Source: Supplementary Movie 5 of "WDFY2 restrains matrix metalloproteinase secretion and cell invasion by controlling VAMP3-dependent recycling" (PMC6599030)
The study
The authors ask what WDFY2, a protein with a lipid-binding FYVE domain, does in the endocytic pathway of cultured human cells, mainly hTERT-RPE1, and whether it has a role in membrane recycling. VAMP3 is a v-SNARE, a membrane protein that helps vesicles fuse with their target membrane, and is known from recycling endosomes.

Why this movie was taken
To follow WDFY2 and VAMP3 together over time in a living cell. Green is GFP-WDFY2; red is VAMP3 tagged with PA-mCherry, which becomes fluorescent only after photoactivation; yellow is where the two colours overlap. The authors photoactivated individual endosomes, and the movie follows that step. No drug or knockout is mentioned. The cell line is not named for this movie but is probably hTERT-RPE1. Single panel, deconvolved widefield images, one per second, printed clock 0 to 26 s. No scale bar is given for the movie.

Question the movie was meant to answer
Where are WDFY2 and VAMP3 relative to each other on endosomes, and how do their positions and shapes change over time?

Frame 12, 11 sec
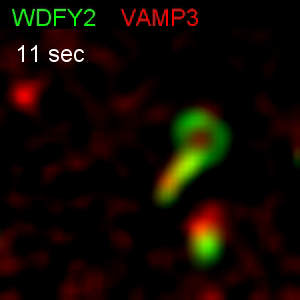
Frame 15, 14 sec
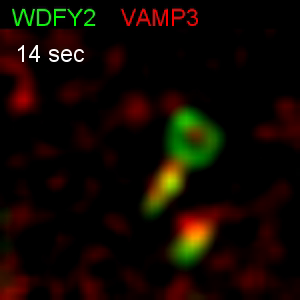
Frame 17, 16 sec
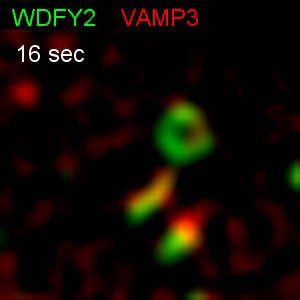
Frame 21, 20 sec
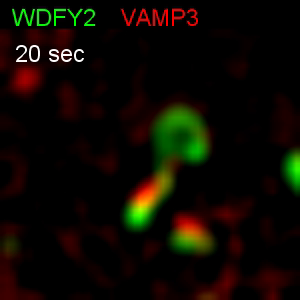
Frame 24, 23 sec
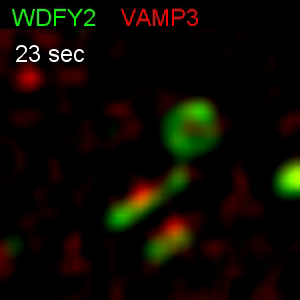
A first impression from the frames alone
A nearly severed neck recovers, and the later break occurs elsewhere. Seen: from 14 s the neck thins while the tubule lengthens. At 16-17 s it is barely detectable. At 18 s the tubule is slightly shorter, the neck signal is stronger and the vacuole is almost perfectly round. The breakup at 23-24 s then occurs along the tubule, leaving a stub on the vacuole. Inference: the junction may be a reversible, protected constriction that resists cutting, or a cut that re-fused. Either would mean that a thin neck in such movies does not show scission.

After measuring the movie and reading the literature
A faint tubule neck brightens before breakage elsewhere
In one endosome, the junction with its tubule almost loses its WDFY2 signal for about two seconds, brightens again, and the tubule then comes apart farther out, so a faint neck in such a movie does not by itself prove a cut.

What could not be tested comes first: this movie has one plane, one frame per second and no membrane, actin or fission marker. Whether the neck was continuous, pulled or protected is therefore not established, and the count is one tubule on one endosome.

What is seen is clear. An endosome marked with GFP-WDFY2 grows a tubule rich in VAMP3. At the junction, WDFY2 falls from about 1.5 times rim brightness at 13 s to 0.28 at 16 s, returns to 0.54 at 18 s and 0.73 at 22 s, and dips again to 0.32 at 23 s. At 24 s the tubule is in pieces, with gaps reading 0 and 6. At 23 s the neck was fainter than the likely break site (34 against 59), so in this one case faintness did not predict where the tubule parted. A stub remains beside the vacuole, but at 25 s its junction is as faint as the neck at 16-17 s, so its attachment is equally uncertain until it brightens at 26 s.

Global focus loss and bleaching do not explain the first dip: rim brightness holds, and summed WDFY2 stays at 412-417 while neck signal falls 8.6-fold. Label moves from base towards tip. My best account is a thin neck drained of label during extension. Change in neck signal goes with change in length (Spearman -0.76, n=10), but neck signal itself does so only weakly (-0.50, p=0.14), lengthening at 3-4 s caused no loss, and the stub neck stayed dim after the break. Extension as cause is a hint.

A full cut with rejoining remains possible: simulated cuts leave the same residual signal, and real gaps are too wide to serve as a control. A neck-only tilt is also possible. A jump in total signal at 17 s may mean a vesicle arrived at the tip.

None of four other movies confirms the event; Movie 11 is suggestive by eye, with focus changes.

Fig. 4d prints the thin neck and its recovery, but the paper says only that the tubule pinches off. Supplementary Fig. 4 shows another carrier leaving a bright base. The nearest opened paper places fission relative to an actin-bearing bud neck (PMC9274145); another shows that elongation can break or spare tubes (PMC5576516). Eight searches found no described neck recovery on an endosome, which is a limited search. The message is modest: a faint neck here was not evidence of scission.

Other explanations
Neck tilted out of the focal plane (about 20%). For: single plane; the hole/rim ratio rises after 20 s and other objects enter from 16 s. Against: rim median and summed signal do not fall at 15-17 s. A neck-only tilt is not excluded.
Complete cut at 15-17 s, then re-fusion or re-abutment (about 20%). For: a simulated full cut of 22-26 px with 18 px blur leaves 0.36-0.23 of rim, matching the observed 0.28. Against: the piece stays aligned with the vacuole and signal returns within 1-2 s. Staying close is weak evidence, because the middle piece also stays nearly still after the real break. True gaps read 0-6 but are wider (about 30 px against 13-16 px), so they do not decide it.
Protected constriction that resists cutting (about 5%). For: the junction outlasts 2 dips. Against: 1 tubule, no force, actin or fission marker, and the stub's own attachment at 24-25 s is uncertain.
Deconvolution or compression artefact (unlikely): the first dip is gradual over several frames; the 23 s dip is one frame below 0.35. VAMP3 in the neck zone also falls (219, 178, 110, 62 at 14-17 s) and returns to 148 at 18 s, but then varies 51-151, so red is noisy.
Separate issue: tubule-side WDFY2 jumps 146 to 200 and the total 417 to 456 at 16-17 s. The bright tip may include an arriving vesicle, and the distal piece at 24 s may be that vesicle leaving.

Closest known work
Nearest opened: PMC9274145 (passages): actin, ARP2/3 and Coronin 1C at the endosome bud neck define the fission site, and actin structures are maintained there after fission. Same: where fission occurs relative to the base. Differs: Rab7 late endosome buds; no transient neck loss and recovery in the passages read.
PMC5576516 (opened, passages): elongation of protein-scaffolded tubes raises tension until scission; bare tubes survive up to 20 µm/s. Same: extension linked to breakage or survival. Differs: mainly reconstituted tubes; no neck recovery on an endosome in the passages read.
PMC8325962 (opened, passages): tubules marked by 2xFYVE(WDFY2) in RPE-1 cells and motor adaptors. Differs: no neck recovery in the passages read.
PMC13534707 (opened, passages): yeast dynamin Vps1 constricts and cuts tubes. Differs: no reversible endosome neck in the passages read.
Abstract only: PMC5412567 (spastin and IST1 in tubule fission), PMC4021352 (motors give longitudinal tension for fission).
Left as new: one recorded instance of a neck signal nearly lost and regained before a break farther out, already printed but not remarked on.

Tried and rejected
Global focus loss, bleaching and splicing as the cause at 15-17 s: rejected. Separated pieces as a blur control: inconclusive, because all gaps are wider than the neck gap. Simulation: left cut and thin neck both open. Neck ratio against tubule length: none (-0.05); against length change: -0.50, p=0.14; only change against change reached -0.76. Several correlations were tried, uncorrected. Joint drift as proof of attachment: not used, since the lower endosome moves the same way. Special roundness at 18 s: rejected. The first script failed on an import.

